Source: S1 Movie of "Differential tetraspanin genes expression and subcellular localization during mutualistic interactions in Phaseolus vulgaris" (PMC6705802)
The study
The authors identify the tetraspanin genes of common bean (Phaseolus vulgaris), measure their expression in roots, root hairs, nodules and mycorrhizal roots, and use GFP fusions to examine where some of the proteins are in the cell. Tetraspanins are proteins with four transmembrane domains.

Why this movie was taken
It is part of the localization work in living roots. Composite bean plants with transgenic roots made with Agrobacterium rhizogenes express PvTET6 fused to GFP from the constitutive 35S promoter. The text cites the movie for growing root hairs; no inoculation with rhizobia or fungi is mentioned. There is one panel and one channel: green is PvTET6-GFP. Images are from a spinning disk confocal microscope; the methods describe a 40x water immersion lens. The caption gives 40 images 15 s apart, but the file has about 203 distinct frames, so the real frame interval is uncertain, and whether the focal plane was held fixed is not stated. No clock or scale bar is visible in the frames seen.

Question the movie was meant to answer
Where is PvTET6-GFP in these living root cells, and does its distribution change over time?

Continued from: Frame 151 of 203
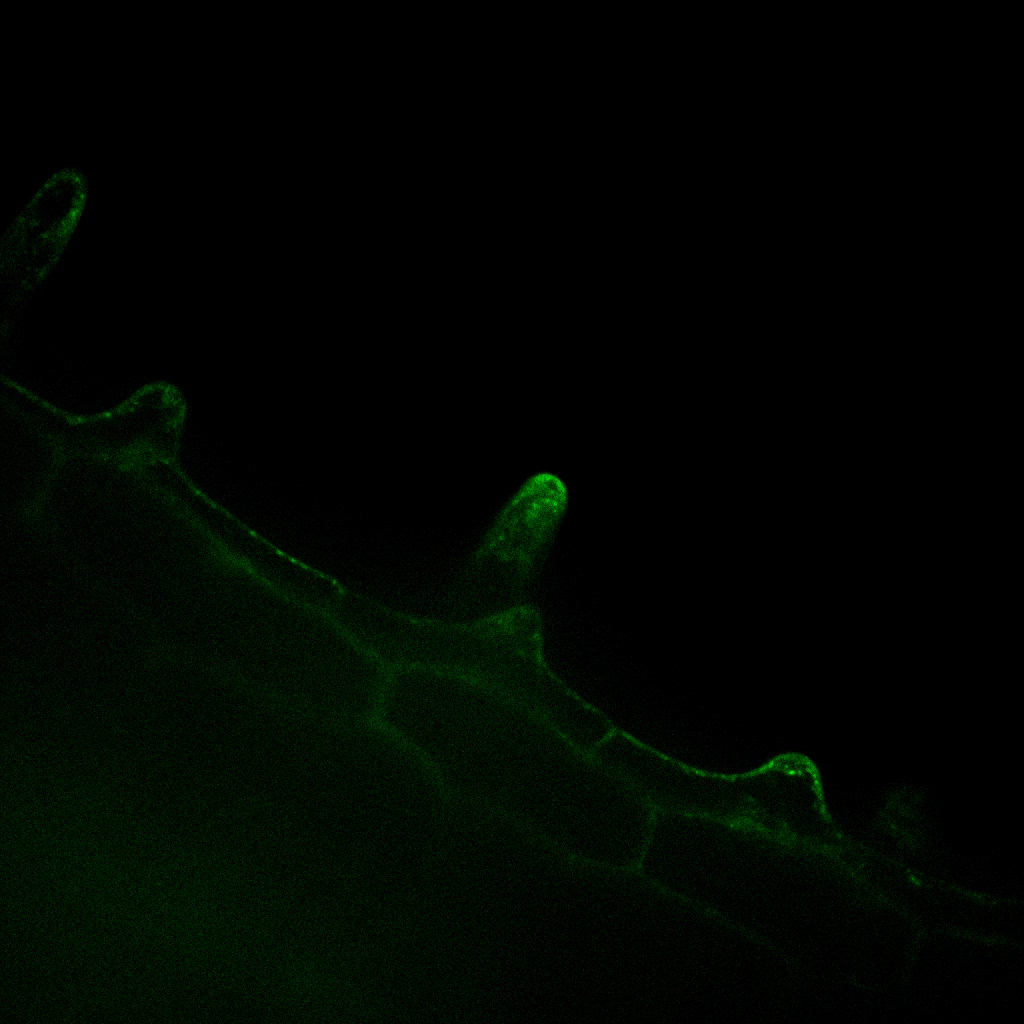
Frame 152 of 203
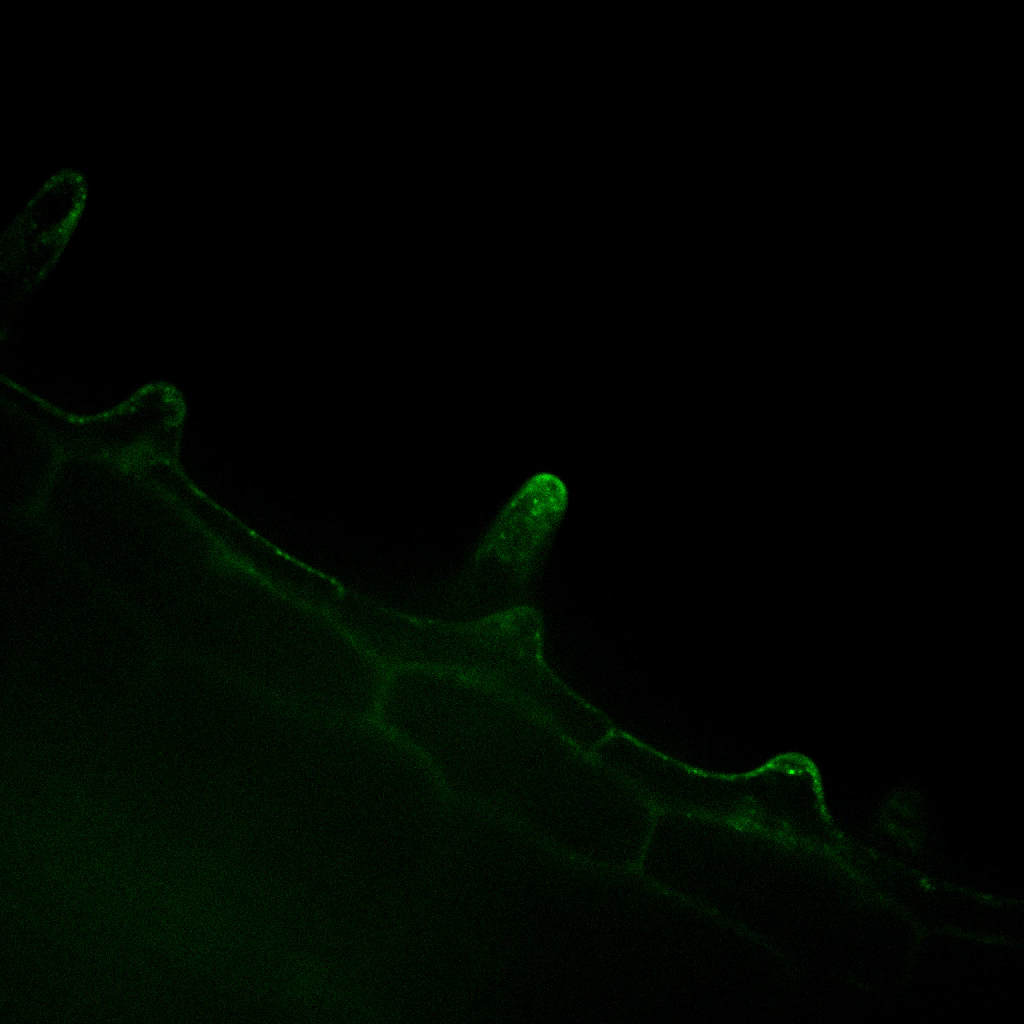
Some PvTET6-GFP compartments stay put while others shift, and because the cell outlines and the faint neighbouring bulge look much the same, a depth change is a less likely explanation here. Two bright beads on the outer line of the epidermal cell beyond the first bulge keep their positions, as does the compact group under the third bulge's dome. One of these beads lies where a travelling bead came to rest several frames ago, so it is probably a compartment that has paused in the cortical cytoplasm. Being still now does not make a bead a membrane patch, although the other could be a cluster in the plasma membrane.

In the middle hair, the small pocket under the dome becomes less distinct and several puncta stand out behind the apex, so its internal compartments have probably rearranged within one frame. Beyond the third bulge, a bright punctum lies slightly farther along the cell edge, away from the bulge, continuing a shift visible over the previous frames, so it is probably being carried. The middle hair's tip has not advanced.

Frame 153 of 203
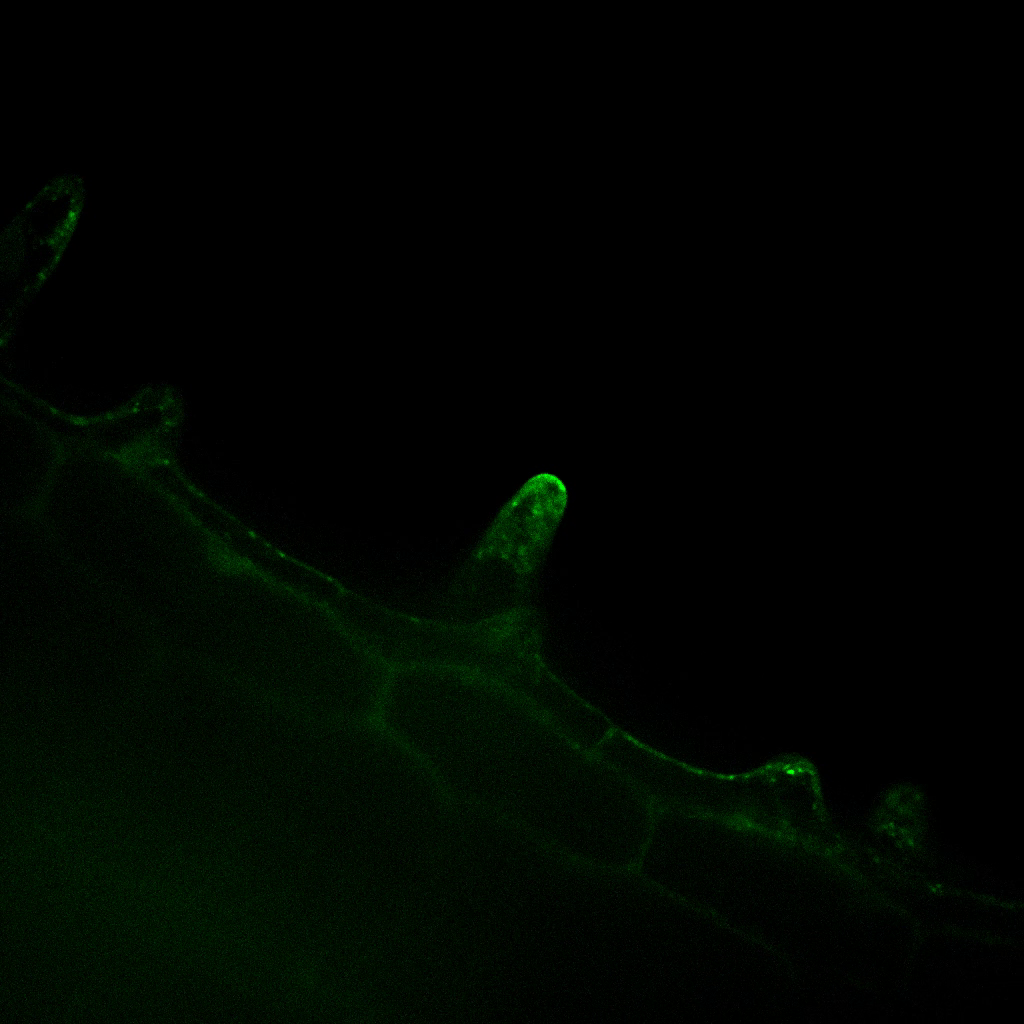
The plane has jumped to another depth, in the same direction as at frames 18, 88 and 144, so most of this one-step change is not PvTET6-GFP moving. The neighbouring bulge reappears full of speckled label while the domes of the first, middle and third bulges soften together.

What survives the jump is informative. The compact group under the third bulge's dome stays in place and looks brighter as the dome's edge blurs, so it probably extends in depth inside the cell, supporting internal compartments separate from the membrane pool. Two beads on the outer line beyond the first bulge also persist, again suggesting held compartments or membrane clusters. Beyond the third bulge, the punctum lies farther along the edge by about the same distance as in the steps before the jump, roughly a fifth of a hair width, so it is probably being transported at a steady pace and is not an effect of the new plane.

In the middle hair, PvTET6 forms a bright apical rim, with coarse clusters and dark, vacuole-like spaces behind it. The tip has not advanced.

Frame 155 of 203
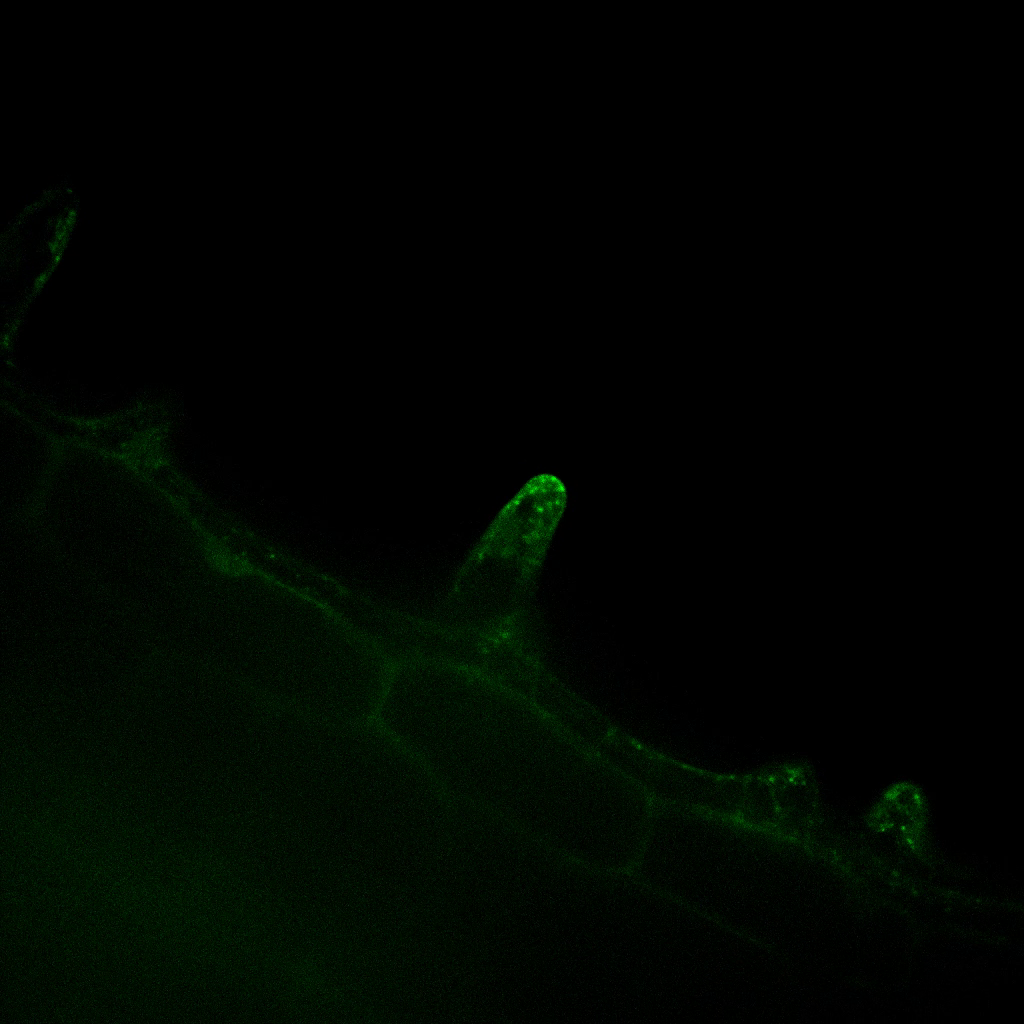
The plane steps again to another depth, in the same direction as at frame 153 and further, so the broad changes are mostly not PvTET6-GFP moving. Frame 154 differs modestly; then the first bulge's dome, the outer epidermal line and its two beads fade together as the neighbouring bulge gains a sharp rim with puncta inside.

The new depth shows how the third bulge is organized. Thin labelled strands, one carrying puncta, cross its dark interior between the dome and the inner side of the cell. A strand was already faintly visible before the step, so these are probably cytoplasmic strands spanning the vacuole, which supports my earlier suggestion that an inner punctum rode one. The compact group under the dome now appears as several separate puncta, favouring a cluster of small compartments over one large body.

In the middle hair, distinct puncta lie beneath and behind a weaker apical rim, above a dark lower shank that is probably vacuole. Another cluster appears at its base, where the middle bulge's dome stood in the other plane, so that bulge may be the base of this hair cut at a different depth. The tip has not advanced.

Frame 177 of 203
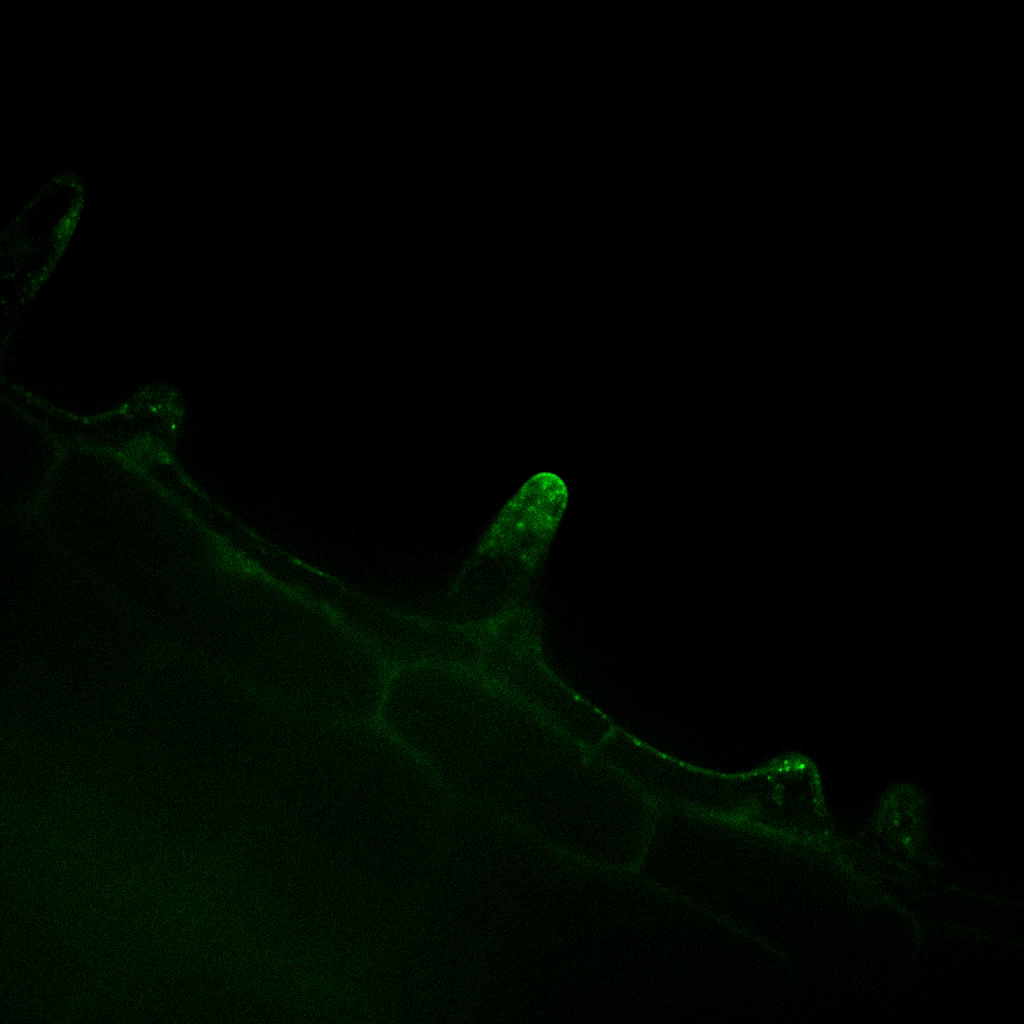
The third bulge keeps its cluster of PvTET6-GFP compartments under the dome while remodelling the cytoplasm that crosses its vacuole. The thin strands first become faint, leaving a small labelled knot in the lumen, then a single punctate strand thickens below the cluster and carries several spots. The neighbouring bulge changes only slowly while this happens, so this is better evidence for real traffic than the earlier cycles: cytoplasm probably flows into the strand, bringing endosomes, Golgi-derived bodies or vesicles with it. The direction of travel along the strand can't be read.

Elsewhere direction is clear. In the middle hair, puncta move baseward along the flank facing the third bulge and, less strongly, tipward along the opposite flank, as in circulating cytoplasm. A bead on the epidermal cell beyond the first bulge again runs toward that bulge. A rounded dark pocket forms just beneath the middle hair's dome and persists for several frames, probably a vacuole lobe pushing forward again.

Three frames before the end the plane jumps away, dimming the first hair and first bulge, and then returns past its starting depth, so the neighbouring bulge dims as the first and third bulges and the outer line sharpen. The speckled label that replaces the pocket, and the first hair's apparent lengthening, are therefore probably depth. The middle hair's tip has not measurably advanced.

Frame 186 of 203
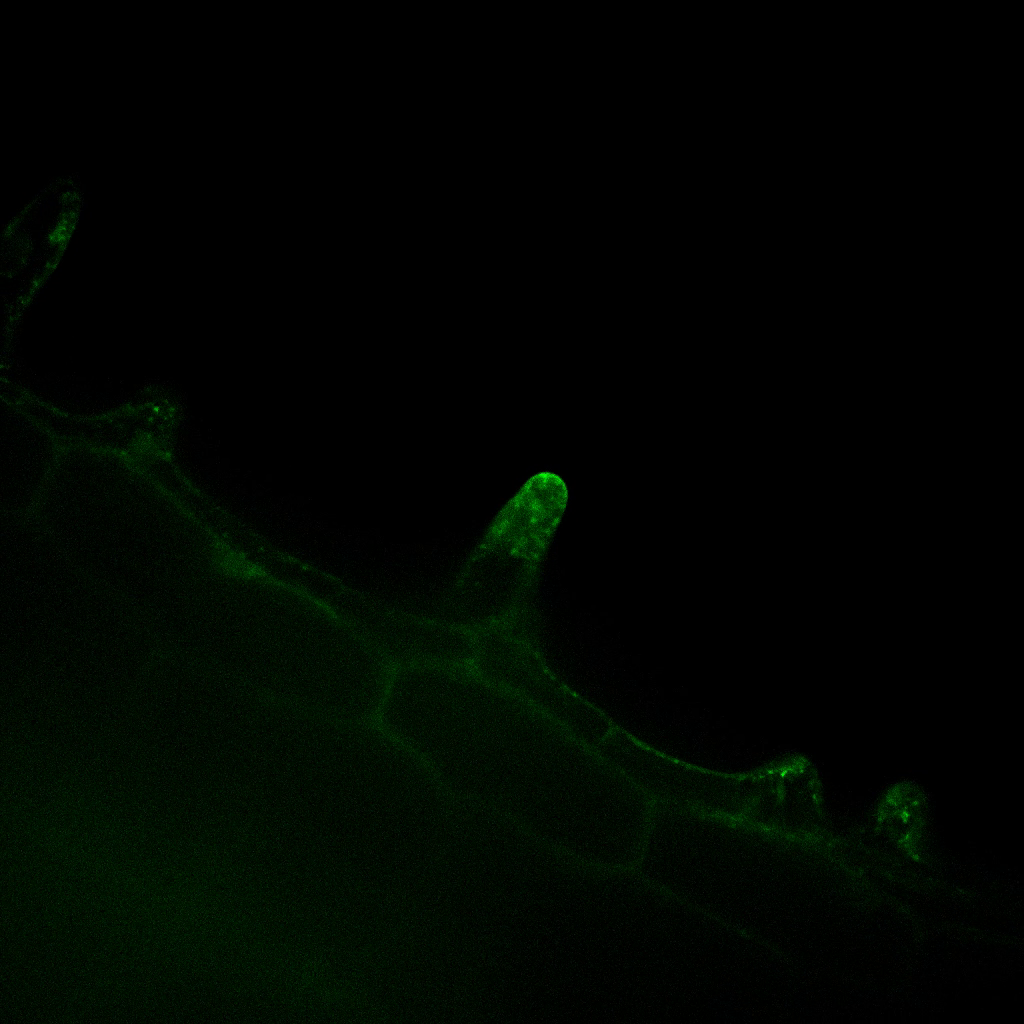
The third bulge rearranges its PvTET6-GFP compartments from a row under the dome into the cytoplasm crossing its vacuole. The row holds at first, then puncta concentrate at the top of the strand, and by the end the row is looser and labelled strands run from the dome toward the cell's inner side. Compartments may be passing from the dome into these strands, though none can be followed along one. The neighbouring bulge brightens gradually and fills with distinct puncta while beads on the outer line beyond the first bulge fade, so the plane is probably drifting again and may be bringing other strands into view. The strands' persistence through this drift supports real bridges of cytoplasm with depth.

In the middle hair, puncta keep regrouping behind the apical rim, and labelled cytoplasm still ends fairly sharply above the dark lower shank, probably vacuole, with a narrow labelled band passing down one side of it. That lasting boundary suggests a large vacuole filling the hair's base, with cytoplasm connected past it by a thin sleeve. The tip still has not measurably advanced.

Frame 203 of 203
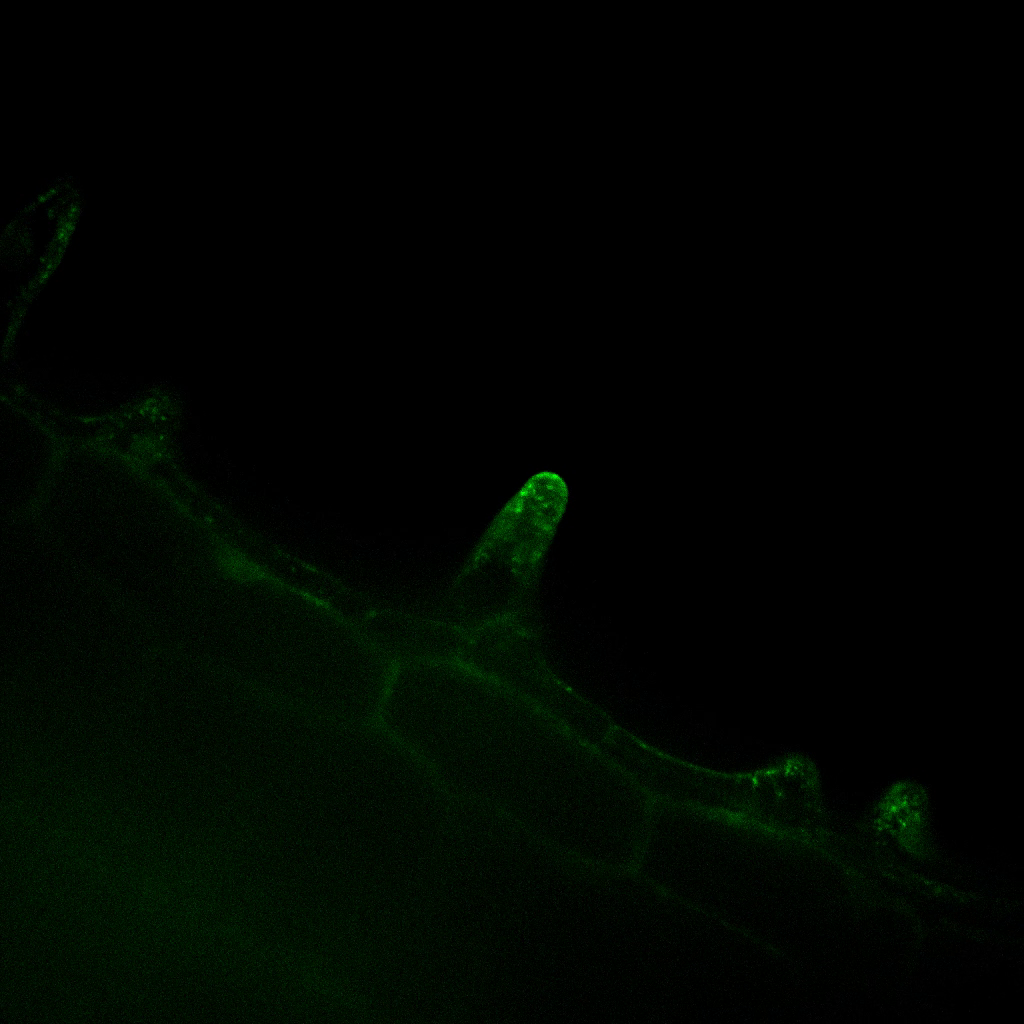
The third bulge remodels the cytoplasm crossing its vacuole. Its long strands first become branched and slanting, then shorten, leaving PvTET6-GFP puncta mainly under the dome and along its near shoulder, with short spurs inward and a faint knot isolated in the lumen. My suggested passage from dome to strands is therefore not a lasting one-way transfer; compartments may return to the dome, though none can be followed.

In the middle hair, label spreads from the apex down both flanks around a dark wedge, probably cytoplasm extending around a vacuole lobe. Discrete puncta regroup beneath the bright apical rim, and a small dark space ringed by label ends up under the dome. The neighbouring bulge fills with finer puncta while beads on the outer line fade, so continued drift in depth probably contributes.

Overall, PvTET6 appears in a steady pool fitting the plasma membrane and in moving compartments, perhaps endosomes, Golgi bodies or vesicles. Some of these ran along the outer line of one epidermal cell, mostly toward its bulge, and others moved up one flank of the middle hair and down the other. Without markers their identity remains open. The middle hair's tip ends within about a twentieth of a hair width of where it began, too little to separate from changing depth.

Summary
Young root hairs extend by tip growth, with secretion adding membrane and endocytosis retrieving it. In this bean root, PvTET6-GFP marks three bulging epidermal cells, a neighbouring bulge, two longer hairs and, faintly, the cortical cells. Times are frame numbers because the interval is uncertain; the companion movie of the same fusion has the same 15 s caption, yet its own clock runs at about 2.2 s per frame.

The fusion persists along cell edges and at the middle hair's apical rim while internal puncta travel. On the epidermal cell beyond the first bulge, beads run along the outer line, mostly toward the bulge (34–61, 92–109, 119–139), at up to about a fifth of a hair width per frame. In the middle hair, puncta move tipward along one flank and baseward along the other. The third bulge's puncta coarsen and disperse repeatedly (2–61), gather under the dome (143–153), then share the cell with changing strands that probably cross its vacuole (155–203). The middle hair's apex fills with labelled cytoplasm and reopens dark, vacuole-like pockets several times. After correction for slight tissue drift, its tip shifts by only about a twentieth of a hair width from frame 1 to 203, so growth is not shown.

The plane jumps at frames 10, 18, 88, 144, 150–151, 153, 155, 174 and 176–177, probably also at 2, and drifts between them, so some apparent cycling is changing depth. The first hair's length changes are probably depth too.

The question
Largely, for where it is and whether it moves. PvTET6-GFP lies along cell edges, fitting the plasma membrane, and in internal puncta and cytoplasm; at the middle hair it is strongest at the apex. Frames 31, 88 and 203 show the apical rim, and 151–152 separate the third bulge's edge from puncta inside it. Thin cortical cytoplasm could still contribute to the edge signal.

The distribution does change. The best evidence is the beads that can be followed frame by frame, a labelled mass climbing the middle hair (64–76), clusters rising up it (134–141), and opposite flows on its two flanks, which one depth shift could not produce. Strand remodelling at 158–173 also falls between jumps. Most slower changes in the domes are confounded by depth. Absolute speeds and compartment identities remain unresolved without a scale, reliable timing and markers.

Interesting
The middle hair keeps PvTET6 at its apex without clear advance. The protein may mark a polarized tip even when growth is slow or paused, or simply follow abundant membrane. Arabidopsis hairs can grow at 1–2 µm per minute (PMC3792037), so whether this hair has paused depends on the true frame interval. I am confident of the enrichment, less so of its meaning. Longer timed z-stacks of growing and arrested hairs, with a general membrane marker as reference, would test it.

Compartments circulate in the hair and pause and run along the epidermal edge. Circulation and reverse-fountain streaming on actin are typical of Golgi bodies and mitochondria in root hairs (PMC3953408), so PvTET6 probably rides organelles moved by actin and myosin. I am fairly confident of the directions, not of the cargo. Endosome, trans-Golgi and Golgi markers, plus actin disruption, would test both.

Dark pockets repeatedly reach the middle hair's apex. Vacuole lobes may alternate with cytoplasm where growing hairs usually exclude vacuole; in Arabidopsis hairs, vacuoles move into the tip when actin is disrupted (PMC3792037). My confidence is moderate, because depth also changes. A tonoplast marker in fast z-stacks, with tip position tracked, would show whether lobe advance accompanies pauses.

